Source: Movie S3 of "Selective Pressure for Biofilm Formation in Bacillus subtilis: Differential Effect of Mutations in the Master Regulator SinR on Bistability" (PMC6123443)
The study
The authors grow B. subtilis in microfluidic chambers and follow, by time-lapse microscopy, the expression of motility and biofilm genes in single living cells, comparing the wild type with a mutant lacking the phosphodiesterase YmdB.

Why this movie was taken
It follows selected cells of the wild-type reporter strain (GP2130) in LB medium at 37°C. Phag-cfp reports the motility promoter and PtapA-yfp the biofilm promoter; hag (flagellin) is deleted so cells cannot swim. Phase contrast, CFP and YFP are merged; blue is probably CFP and green YFP (colours not stated). The file seems to be several tracking clips in succession, the first labelled "Fig. 2a cell tracking"; time probably restarts with each clip. The tracked cell is marked by a green frame (an overlay, not fluorescence) and a pink line showing its path. One image every 8 min, played at 1 image per second, so many video frames repeat. No clock or scale bar is visible in the frames seen; chambers are 80 by 90 µm.

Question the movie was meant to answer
How do the two reporter signals of individual tracked cells behave over time, and does their state stay the same or change?

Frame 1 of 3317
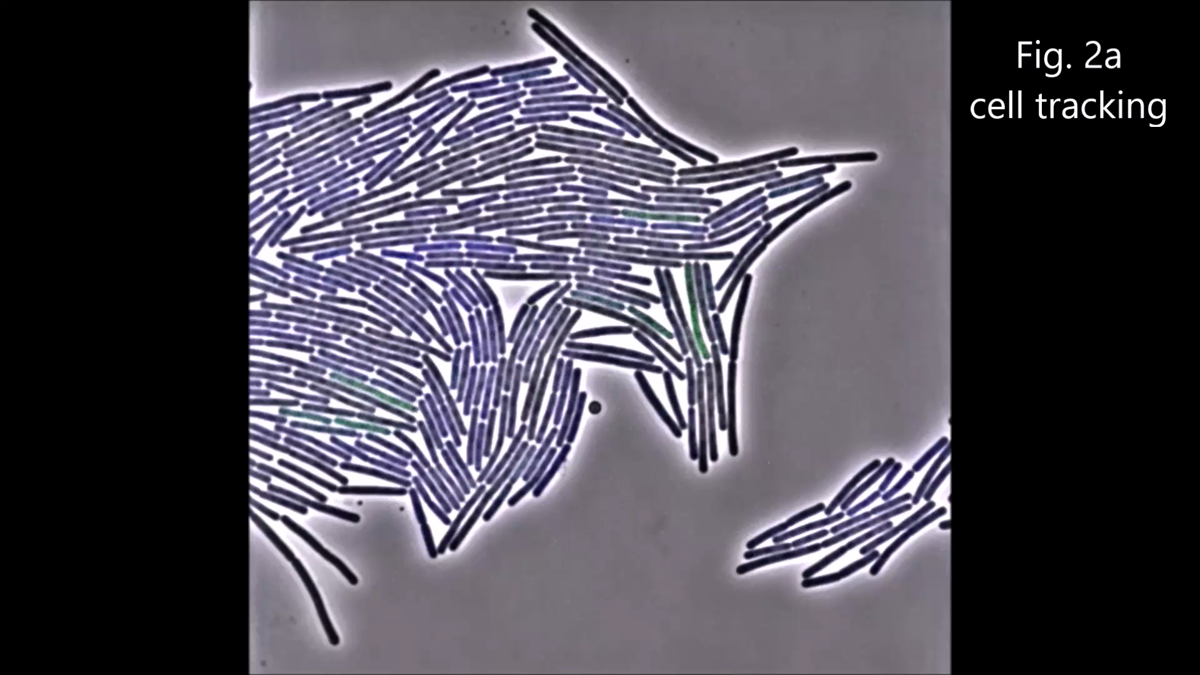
These Bacillus subtilis cells are growing as a single layer in a microfluidic chamber, and a genetic switch lets each one favour motility or biofilm matrix production. In other work, the sigma factor SigD drives *hag* and the cell-separating autolysins, while SinR represses the matrix operon *tapA-sipW-tasA*. SinI and SlrR relieve that repression, and the SinR–SlrR complex in turn shuts off motility genes, so the two programmes tend to exclude each other. Phag-CFP and PtapA-YFP report the two promoters here. Without flagellin the cells cannot swim away, so individuals can be followed to see whether they hold or change their state.

The population is now mostly in the motility-promoter state at varied strength: many rods in the large microcolony, and some in the small group opposite, carry weak to moderate Phag signal, while only a handful show PtapA. Several PtapA-positive cells lie end to end or side by side, so they are probably recent sisters sharing an inherited state, though one frame cannot prove descent. A few look intermediate, perhaps with both reporters, since stable fluorescent protein can outlast promoter activity. The darkest rods at the colony margin may be low in both, although phase contrast in the merge could mask weak signal. No tracked cell is marked yet.

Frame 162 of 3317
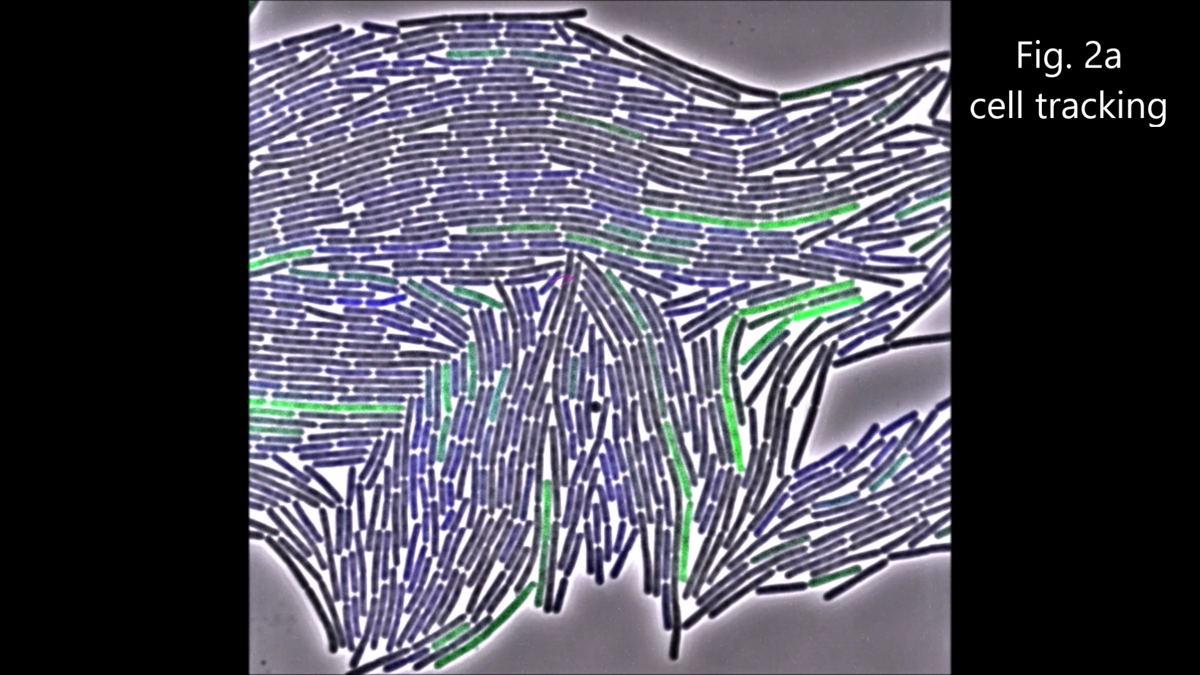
The matrix programme is strengthening in the cells that already ran it and starting in a few others, while most of the population stays in the motility state or low in both. The PtapA rods beside the central wedge and in the upper layer brighten steadily as they elongate. Growth dilutes stable YFP, so this rise means that synthesis outpaces dilution and the promoter is truly active, probably because SlrR is titrating SinR and reinforcing its own expression.

Their progeny remain PtapA-positive and lie end to end in lengthening files, supporting the earlier idea of inherited state; low SigD-dependent autolysin may keep them linked, though crowding also aligns rods. Weaker PtapA signal also emerges in scattered cells, including some at the lower margin and in the small group, so the same medium does not switch neighbours together.

Growth has pushed the two groups into contact. The tracked rod near the wedge's apex is moving the other way: its Phag signal has risen nearly twofold as it grew and divided, with no PtapA, so CFP synthesis outpaces dilution and SigD activity is probably rising in this lineage.

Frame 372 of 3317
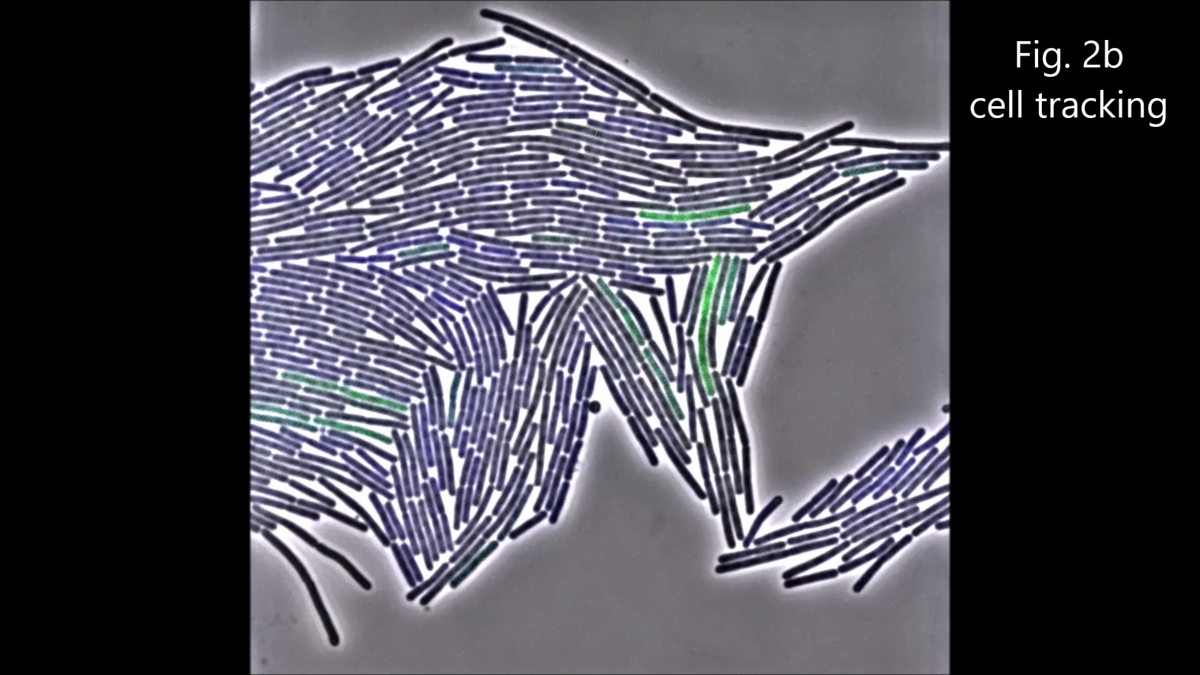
The followed lineage committed to the motility state before this clip ended: the tracked rod near the wedge's apex went from moderate to strong Phag signal, roughly doubling again, and several rods around it brightened as well. It showed no PtapA at any step. Because growth dilutes stable CFP, this rise means sustained synthesis, probably from SigD reinforcing its own expression, and the bright neighbours are probably its close kin.

Matrix cells held their state and a few more joined them, so neighbouring lineages moved in opposite directions in the same medium. The strong PtapA rods beside the wedge stayed bright as they elongated, and previously weak rods at the upper margin, in the wedge and in the merged small group brightened. No strongly PtapA-positive cell clearly reverted to Phag.

Growth pressure bent the brightest file into a tight hook without visibly breaking it. Matrix cells may stay linked because autolysin is low, although one long, undivided cell could also bend this way.

The current, sparser colony is not cell loss: the Fig. 2b clip has restarted the same chamber at an earlier stage, so its weaker PtapA pattern is a starting state, not a reversal.

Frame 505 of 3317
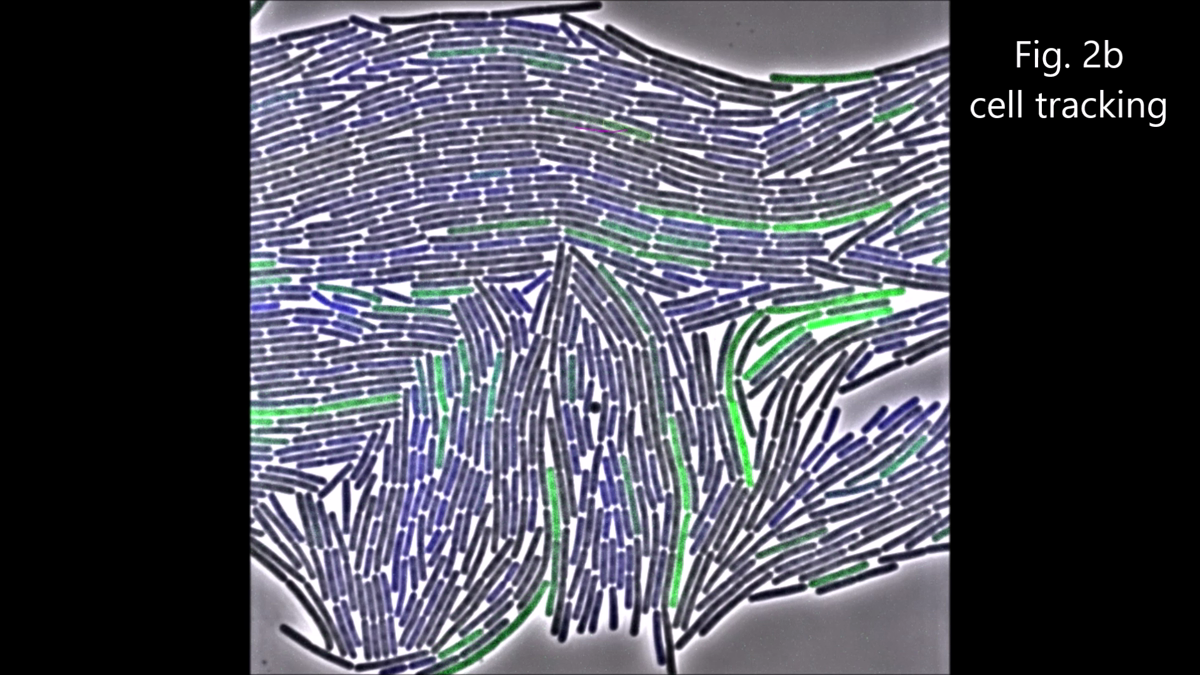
The cells that had begun the matrix programme are strengthening it, and new ones are joining, while most of the colony stays in the motility state or low in both. The two weak rods beside the bright bent cell gained PtapA signal, one almost matching it and its end-to-end neighbour lagging. Along the wedge file, the outer cells also brightened more than the inner ones. If these are sisters, they inherit the state but differ in how strongly they run it, perhaps through unequal SlrR or SinR levels.

Onset remains scattered: weak PtapA appeared in the small group, and a previously dark rod on the upper margin became clearly positive late in the interval. So at least some dark rods were not locked out of the matrix state.

The new track runs beside rods in the upper layer whose faint PtapA signal rose slowly, so the followed lineage is probably switching on. No strong PtapA cell visibly reverted as growth joined the groups and filled the gaps.

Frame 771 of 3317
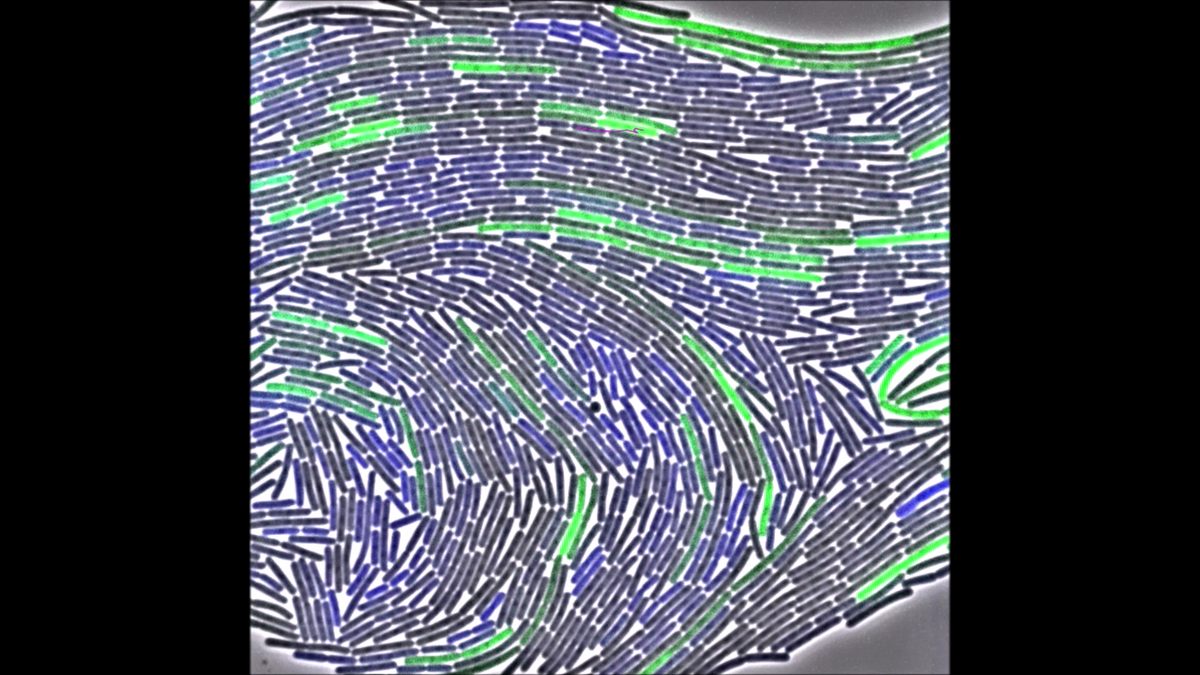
The tracked lineage has switched on the matrix programme: the rods along its short path went from faint to strong PtapA signal, as predicted. Other rods in the upper layer followed, including a cluster further along the same layer, and the margin rod that turned positive late has grown into a long bright file. Rising YFP despite growth dilution again points to sustained synthesis, probably SlrR feedback.

Not every matrix cell holds its output. In the upper-layer file, one cell dimmed while its end-to-end neighbour stayed bright and rods just below brightened; the lower wedge file faded too. Their SlrR may have fallen enough for SinR to repress *tapA* again, so growth diluted the stable YFP. They gained no clear Phag signal, so this is weakening rather than proven reversal.

Meanwhile, one rod near the lower margin built up unusually strong Phag beside PtapA cells. Growth filled the remaining gap, and the hooked file folded into a tight U without visibly breaking while being pushed out of view.

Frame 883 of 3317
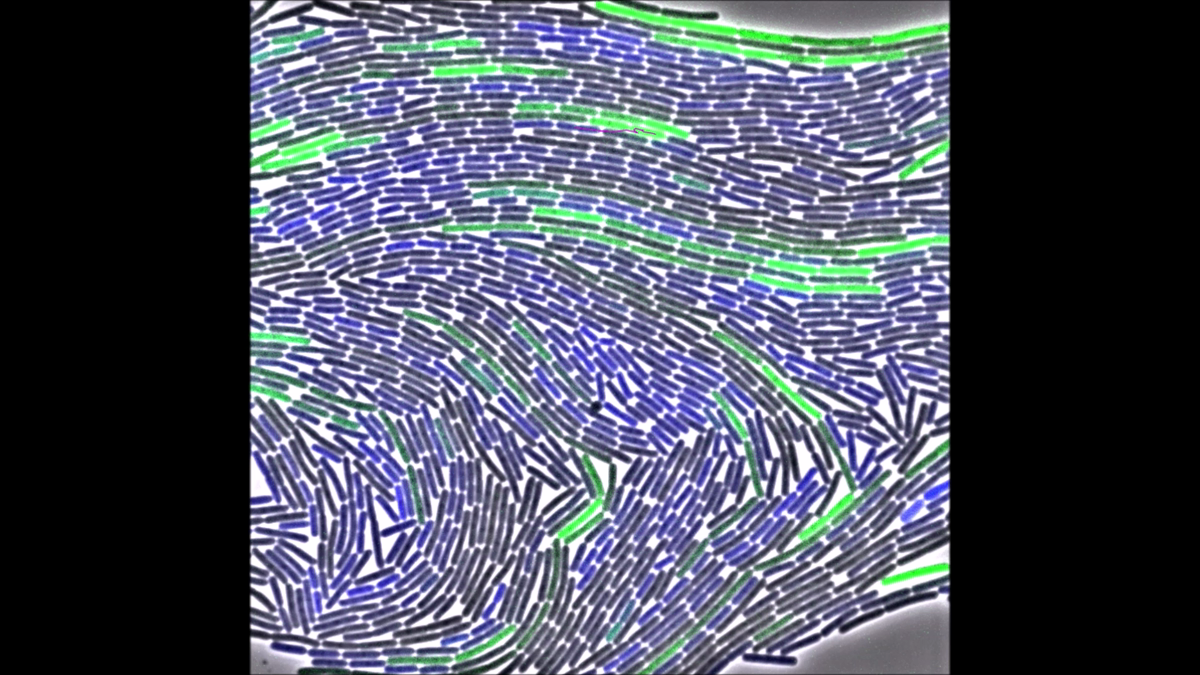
The colony is sharpening its mix of states: matrix cells mostly hold PtapA output, while Phag signal rises in many rods of the wedge and upper layer, suggesting more SigD activity there. The tracked lineage stays strongly PtapA-positive and the upper-margin file brightens along its length, so synthesis still keeps up with growth dilution.

The unusually strong Phag rod near the lower margin now appears as two rods, both still bright. It probably divided, so its daughters inherit the motility state, as matrix cells inherit theirs.

In the upper layer, a Phag-positive file has begun to gain PtapA and now looks mixed. Its PtapA signal climbed step by step while Phag stayed about level, so it is probably a lineage entering the matrix state with earlier CFP still present.

Growth pressure has pushed the U-shaped file out of view and kinked two PtapA files. They fold sharply where neighbouring cells meet end to end, without their ends clearly parting, which fits linked, separately divided cells.

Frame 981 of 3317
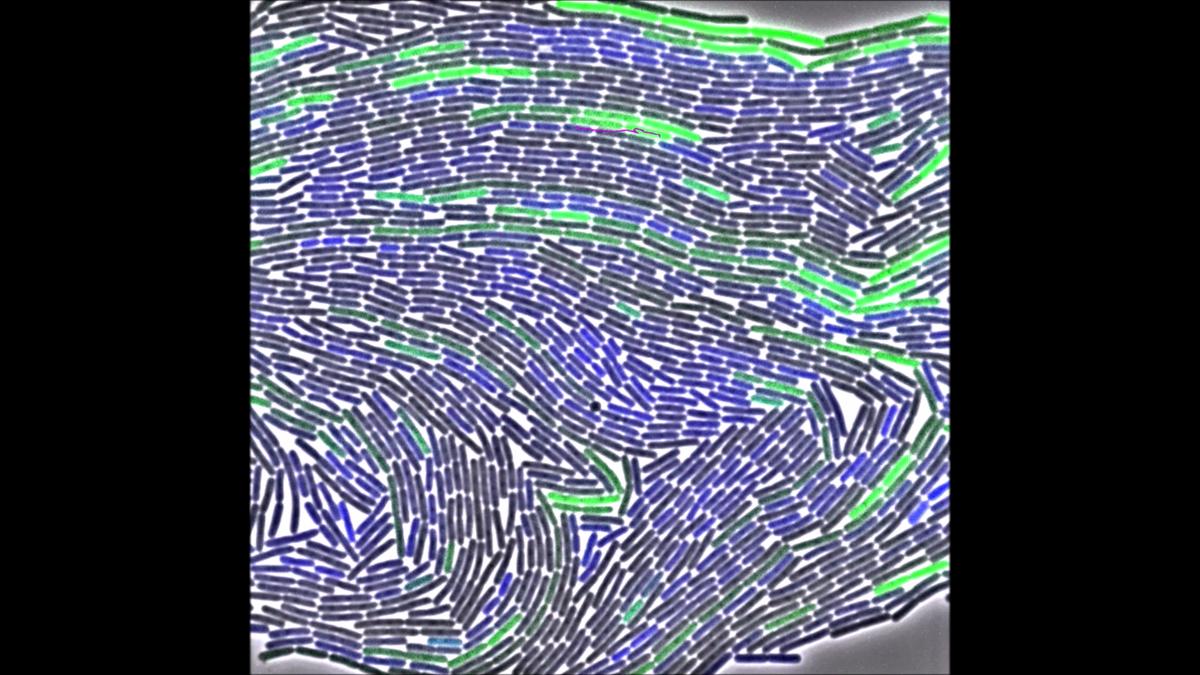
Cells that carried both reporters are moving further into the matrix state. In the mixed upper-layer file, PtapA nearly doubled while Phag fell by about a quarter as the cells lengthened. A separate mixed rod behind the tracked lineage also brightened, as did rods beside the diagonal file. Their Phag signal is probably mostly stable CFP left from earlier SigD activity, being diluted while SlrR relieves SinR repression of *tapA*. That makes the mixed signal a likely trace of switching rather than proof that both programmes run together.

The tracked lineage keeps strong PtapA output, while the diagonal file dims slightly, so output is not uniform among matrix lineages. The two strong Phag rods near the lower margin stay bright.

Growth in the full chamber compresses the files until they buckle. The diagonal file turned a sharp corner where two cells meet, and files above it and at the upper margin folded into a V. Their ends stay close, consistent with chains linked by uncut walls.

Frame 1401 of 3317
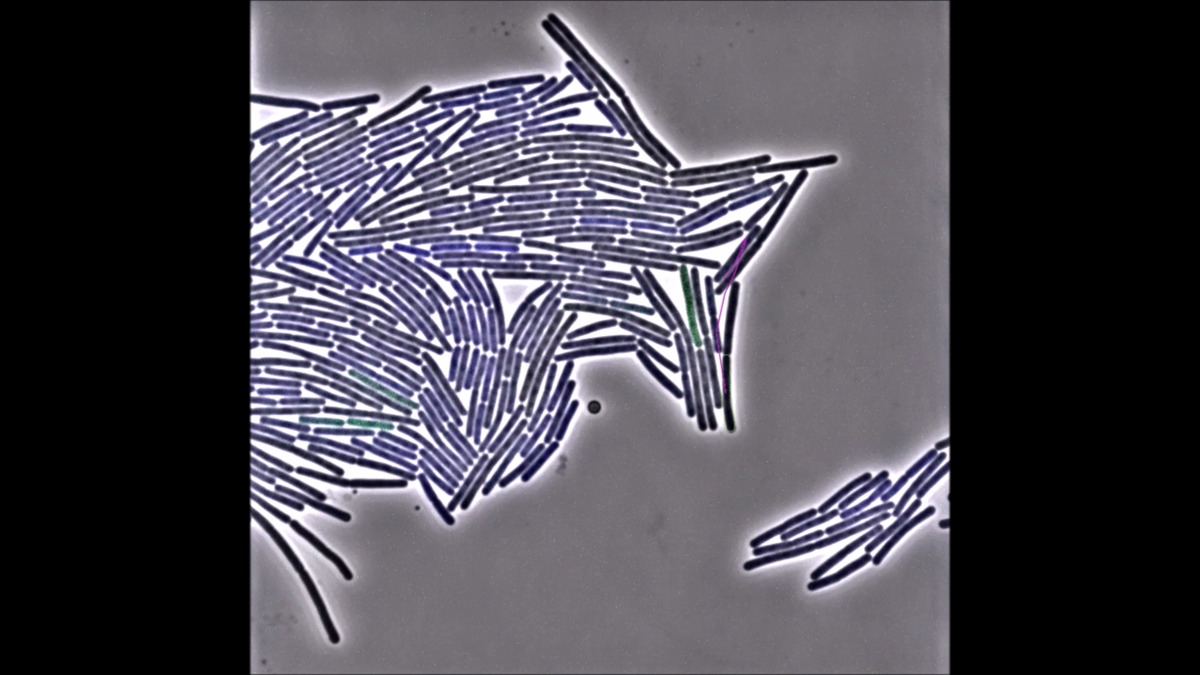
The colony now goes from a uniform start to the first matrix cells. The Fig. 2c clip has restarted this chamber earlier still, so the missing strong PtapA signal is a starting state. The scattered founder groups showed weak to moderate Phag and no visible PtapA. As they grew and merged, Phag output diverged: a short file in the centre stayed brighter while many neighbours faded, probably because SigD activity fell and growth diluted stable CFP.

The tracked lineage shows that loss most clearly. Its founder was among the more strongly Phag-positive cells, and over about 100 min its descendants at the margin faded stepwise to low in both. Its file roughly doubled in length every half hour early on, so dilution after *hag* promoter activity fell can explain most of the fading; the equally exposed founder read clearly, so the dark phase image does not hide the loss.

PtapA appeared only late and weakly, in a rod beside the tracked lineage and a few rods deeper in the colony. SinI or SlrR may have relieved SinR there by chance, since neighbours stayed off. Losing Phag was therefore not enough to start *tapA* in the tracked cells.

Cells hinged end to end in V shapes even in open space, without PtapA signal, so my earlier idea that linkage marks matrix cells is weakened.

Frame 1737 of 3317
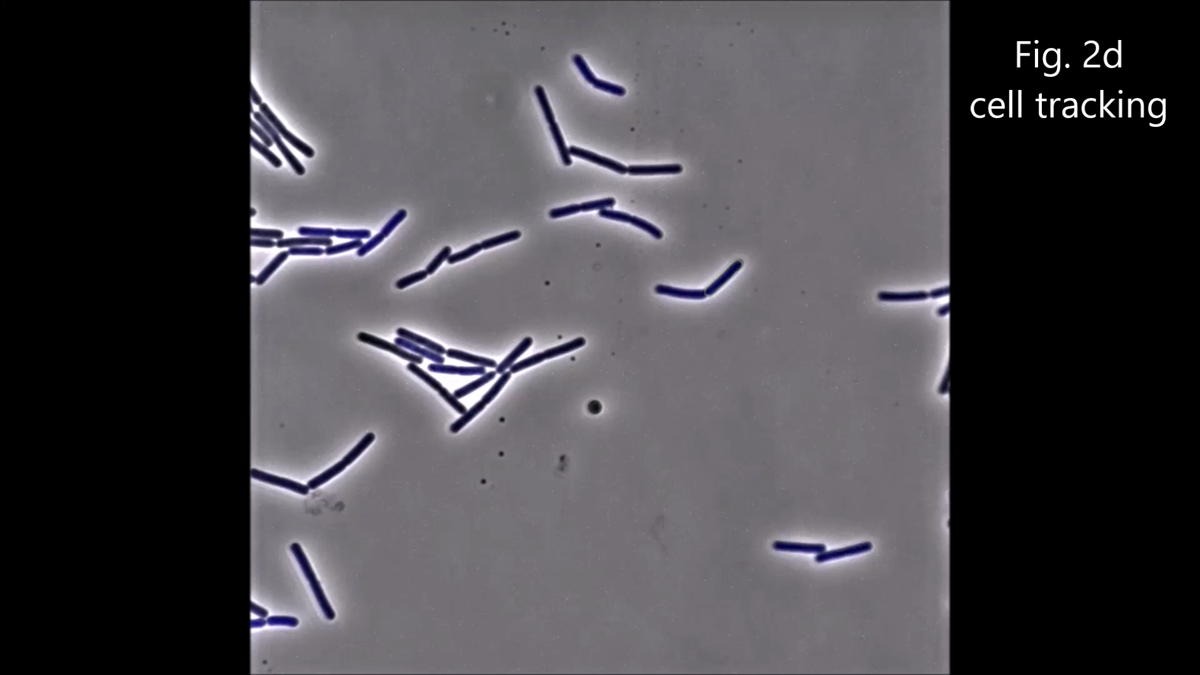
The matrix programme is spreading from a few weak starters to separate sites in the colony, while most cells keep Phag signal or stay low in both. Before the Fig. 2c clip ended, the rod beside the tracked lineage and the end-to-end rods deeper in the colony gained PtapA signal. A rod in the upper layer went from no visible PtapA to strong, outpacing the earlier pairs, as expected if SlrR feedback escalates once SinR yields. Weak signal also arose in scattered rods, including one directly beside the Phag-bright central file, whose rods kept only Phag. Meanwhile a few rods near the wedge's apex became strongly Phag-positive, so both programmes strengthened at the same time in different lineages.

The tracked cells stayed low in both as growth closed the gap and carried them from the open margin into the packed interior. They neither regained Phag nor started PtapA beside a bright matrix file, so contact and crowding alone do not set the state, and the silent state itself persists through growth.

The Fig. 2d clip now restarts the chamber with sparse founders, which show varied Phag and no visible PtapA.

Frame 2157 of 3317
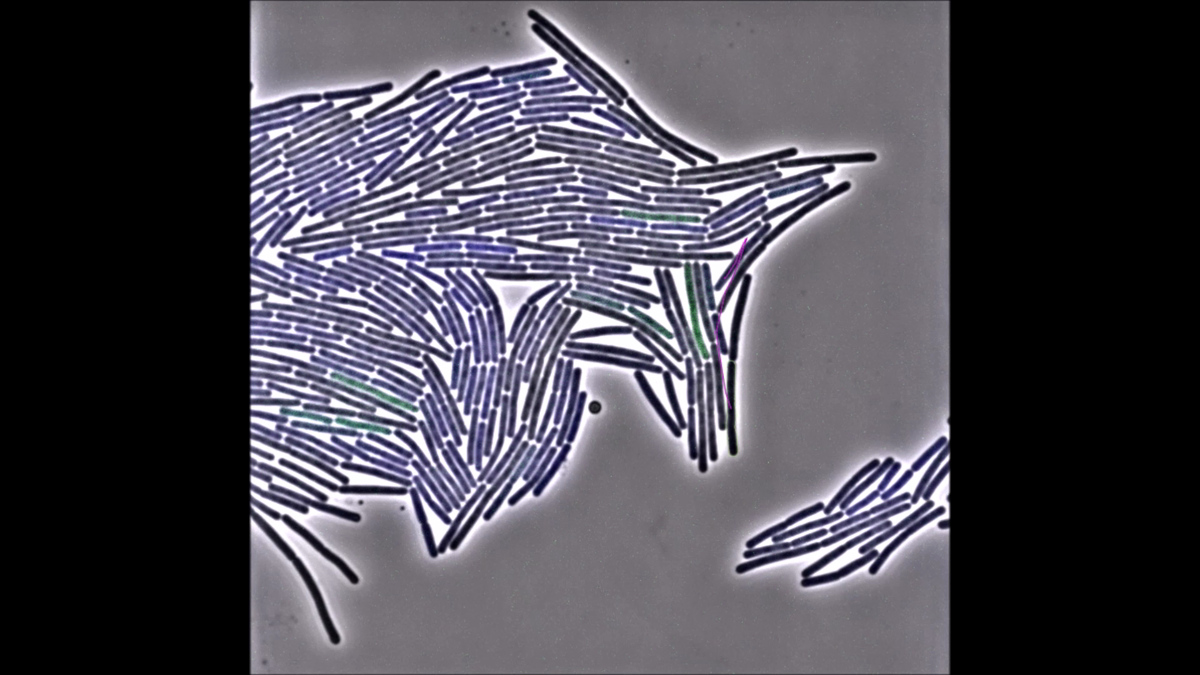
The tracked founder again loses its motility signal and becomes low in both reporters, while the colony passes from a shared motility-leaning state to scattered entry into the matrix programme. Founders multiply and merge while Phag signal thins in many rods but stays high in a short central file, probably because SigD activity falls unevenly and growth dilutes stable CFP. PtapA becomes visible only late: as a trace near the margin, then clearly in the file beside the tracked lineage, in end-to-end rods deeper in the colony and in an upper-layer rod.

The images and the tracked path coincide step by step with the start of the Fig. 2c clip, so this is the same cell in the same growth history, not an independent repeat.

The tracked founder started clearly Phag-positive although it was fully exposed, so its later low signal is a real decline rather than a cell hidden by its dark phase image. It and the nearby PtapA file probably descend from opposite arms of one V-shaped founder pair, which growth folded together. If so, close kin diverged under shared conditions, as expected if chance SlrR–SinR fluctuations trigger onset and inheritance preserves the state afterward.

